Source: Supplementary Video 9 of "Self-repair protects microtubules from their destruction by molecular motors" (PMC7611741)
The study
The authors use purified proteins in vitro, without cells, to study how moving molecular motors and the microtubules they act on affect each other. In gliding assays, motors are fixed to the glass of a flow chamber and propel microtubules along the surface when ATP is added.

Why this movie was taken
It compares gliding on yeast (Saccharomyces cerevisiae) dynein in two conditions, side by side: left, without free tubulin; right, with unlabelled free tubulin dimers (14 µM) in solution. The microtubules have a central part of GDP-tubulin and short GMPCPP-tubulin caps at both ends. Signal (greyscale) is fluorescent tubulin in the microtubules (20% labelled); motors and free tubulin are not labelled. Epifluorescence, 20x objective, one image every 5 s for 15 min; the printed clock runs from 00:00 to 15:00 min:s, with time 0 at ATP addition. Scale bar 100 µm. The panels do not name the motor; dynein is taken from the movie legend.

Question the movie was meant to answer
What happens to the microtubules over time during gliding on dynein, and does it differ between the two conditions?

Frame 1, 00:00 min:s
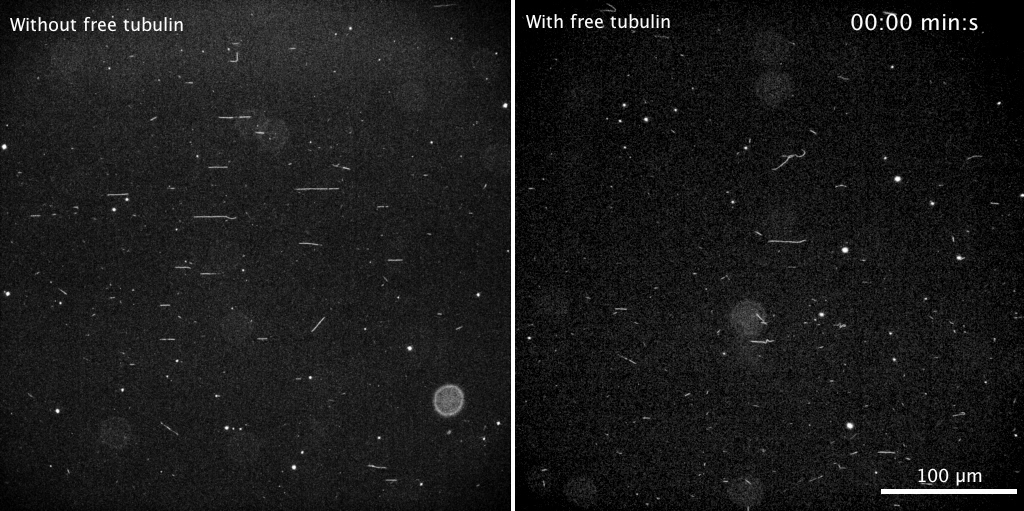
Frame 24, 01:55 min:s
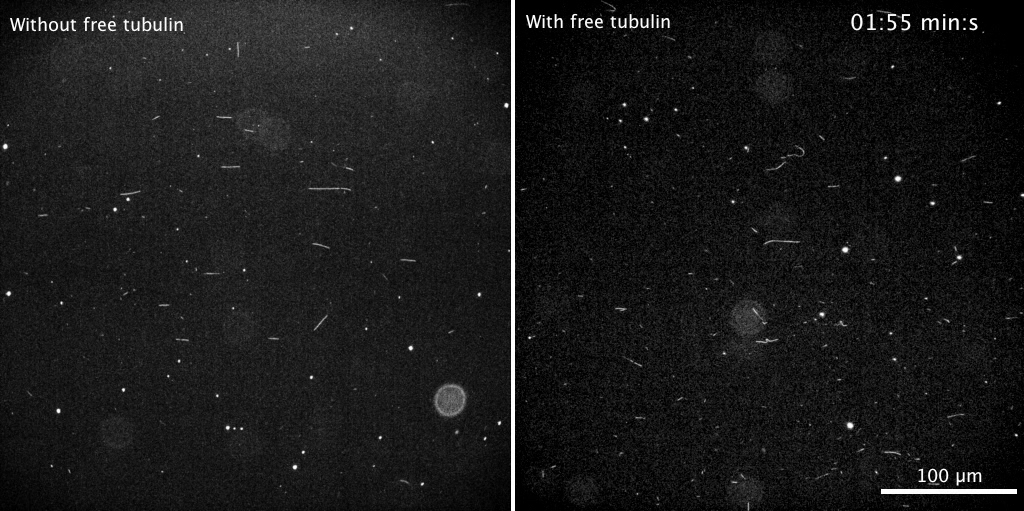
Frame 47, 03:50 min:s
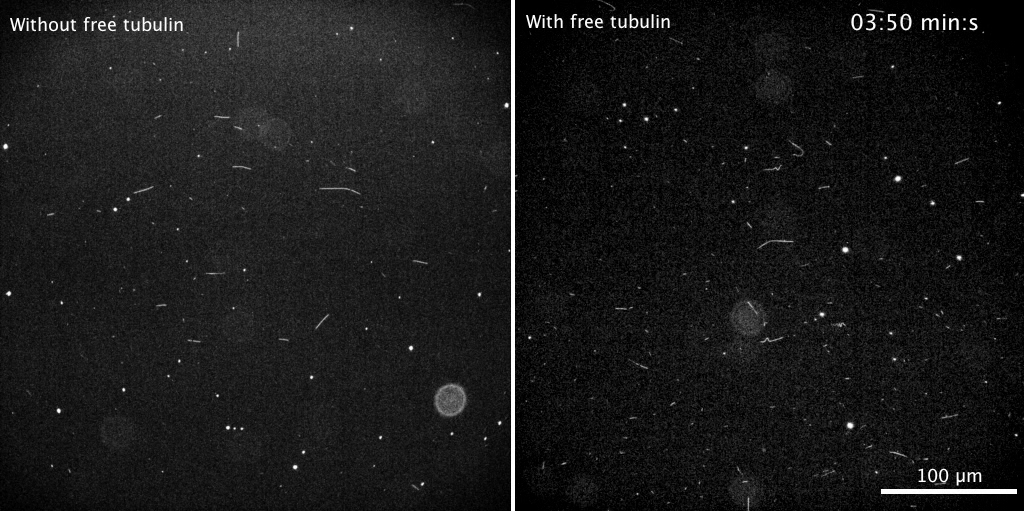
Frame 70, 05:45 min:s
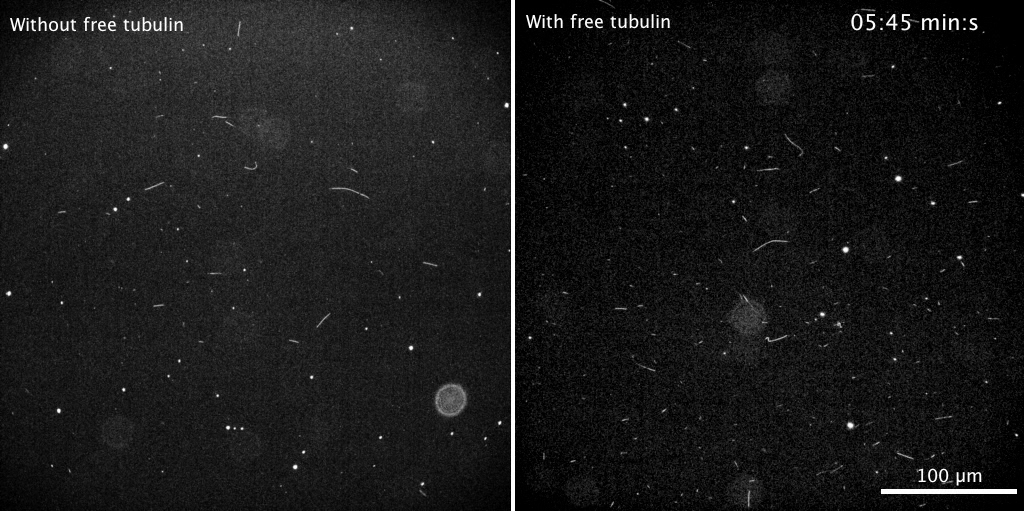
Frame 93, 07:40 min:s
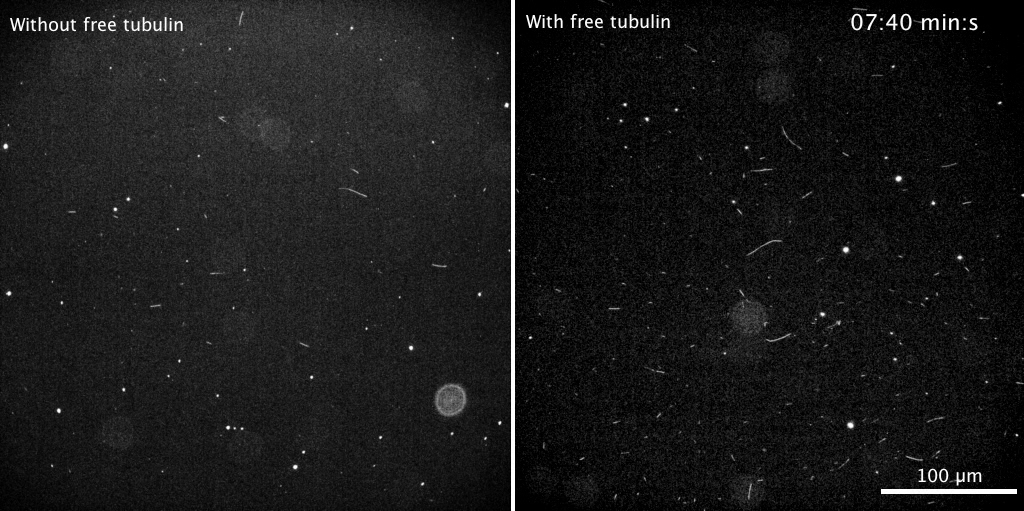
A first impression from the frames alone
Gliding speed appears to drift in opposite directions: slowing without dimers, speeding up with dimers. Seen: rough rear-end positions of the longest filament without free tubulin give about 80 nm/s in the first two minutes, about 65 nm/s to 05:45 and a little under 60 nm/s to 07:40. The longest filament with free tubulin starts at about 30-35 nm/s and reaches about 50-60 nm/s in the last three minutes at nearly constant labelled length. The notes report a speed difference between chambers but not the opposite trends. Known: free tubulin could in principle occupy dynein's microtubule-binding domains. Inference: the inhibitor may be relieved as tubulin polymerises, ageing filaments may become poorer or better tracks, or nucleotide, temperature or motor density may drift differently in the two chambers.

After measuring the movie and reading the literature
Opposite speed drifts not shown across tracked filaments
One long microtubule seems to slow down and another to speed up, but among those with free tubulin followed from start to end only 3 of 9 gained speed, and the few without it give slopes too uncertain to show a slowing, so opposite drifts of the two chambers are not established.

What could not be tested comes first: there is no second dynein gliding movie and no stable-microtubule dynein control, and no call is left to score bending against speed or open Fig. 5. Everything below concerns one chamber per condition.

The first reader saw one long microtubule slow down on dynein without free tubulin and one speed up with it. I tracked the measurable filaments in both chambers against stationary spots on the glass. The two filaments behave roughly as described, but less strongly. Without tubulin the longest filament's rear end moves at 71, 66, 67 and 58 nm/s; the reader's first value includes about 6 nm/s of stage drift, and the last window covers break-up. With tubulin the longest filament rises from about 38 to 46 nm/s, mostly within six minutes.

Other filaments do not establish opposite trends. With tubulin, 3 of 9 filaments followed from start to end gained speed, one of them the longest itself. Length-stable slopes are +0.18 [-0.20, 0.54] nm/s per minute with tubulin (n=59) and -0.56 [-2.14, 0.72] without (n=16). The same tracking recovered synthetic ramps, and a variant of it detected an 18% fall in the GMPCPP kinesin panel.

Several results go the other way. Taking every track with tubulin, the slope is just positive, +0.44 [0.08, 0.80], n=67; it vanishes only when seven filaments chosen afterwards are dropped. Filaments over 8 µm rise early, +1.50 [0.69, 2.82], n=13, while shorter ones are flat. Without tubulin, 5 of 6 fast filaments, the longest included, are slower late than early, two of the five by under 2 nm/s, and centroid slopes fall in 10 of 13 tracks (p=0.048), although the ends do not agree. A modest slowing without tubulin therefore remains possible.

The cause of the early rise is untested. At least three filaments in the crops I viewed start hooked, crossed or kinked and later straighten, so obstruction is plausible; for the longest one it was not seen. A dissolved inhibitor would be expected to slow short filaments too, but this is inference.

On kinesin, Video 8 is flat without tubulin and slows slightly with it, not the claimed pattern, but a different motor.

Figs 1 and 4, Supplementary Fig. 1 and the passages read contain no dynein speed-time result. The nearest outside paper opened reports hours-long temperature drift of kinesin gliding speed. I judge the opposite drift unproven and most likely a two-filament selection effect.

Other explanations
1. Modest real slowing without tubulin, from ageing lattice, ATP or temperature (about 20%): for, 5 of 6 fast filaments fell; against, slope CIs include zero and one filament rose 41→68. Causes not separable: 2.7 mM ATP, no regenerating system listed in the passages read, stage at 37°C. The GMPCPP kinesin panel shows that such drift occurs in this assay.
2. Free tubulin occupies dynein and is relieved as it polymerises (about 5%): for, early rise in long filaments; against, filaments of 8 µm or less are flat and 6 of 9 do not rise. Not tested directly; an inhibitor acting only on long filaments cannot be excluded.
3. Chamber-wide warming or ATP change on the right (about 5%): would be expected in short filaments too; not seen there.
4. Stage drift alone (about 5%): accounts for about 6 nm/s of the left early value only.
5. Residual flow: left chamber right-movers 67 against left-movers 27 nm/s in the first window, but left-movers at 60-80 exist and slow ones also move right; right chamber bias about 0 early, +5 to +6 at 10-12.5 min. Unlikely as main cause; the late bias on the right is unexplained.
6. Survivorship explains the falling pooled left mean (50-53→34-35), not within-filament change.

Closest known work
Nearest opened: PMC7611741, same assay, averages only: kinesin speed unaffected by free dimers, no speed-time plot found. PMC3108588 (opened in passages): kinesin gliding speed rises over several hours without temperature stabilisation; same, slow drift of gliding speed; differs, motor, timescale, taxol microtubules. PMC3970804 and PMC4569553: search results only, not opened. Five searches listed nothing on opposite dynein drifts with and without tubulin. Left as new: nothing established; at most an early rise in 13 longer filaments in one chamber.

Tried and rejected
Smoothed tracks: smoothing biased first and last windows, replaced by linear fits in 75-s windows. End-based speeds of the longest right filament: noisier than centroid. Pooled left mean: composition changes. Flow-bias model. First kinesin run printed nothing, rerun in checks. Limits: tracks may be fragments of one filament, so n is tracks and not always independent; taxol panel of Video 1 not tracked. Seen but not pursued: a slow class (10-30 nm/s) on the left; kinesin slower with tubulin in Video 8, about 390 against 465 nm/s, unlike the paper's averages.

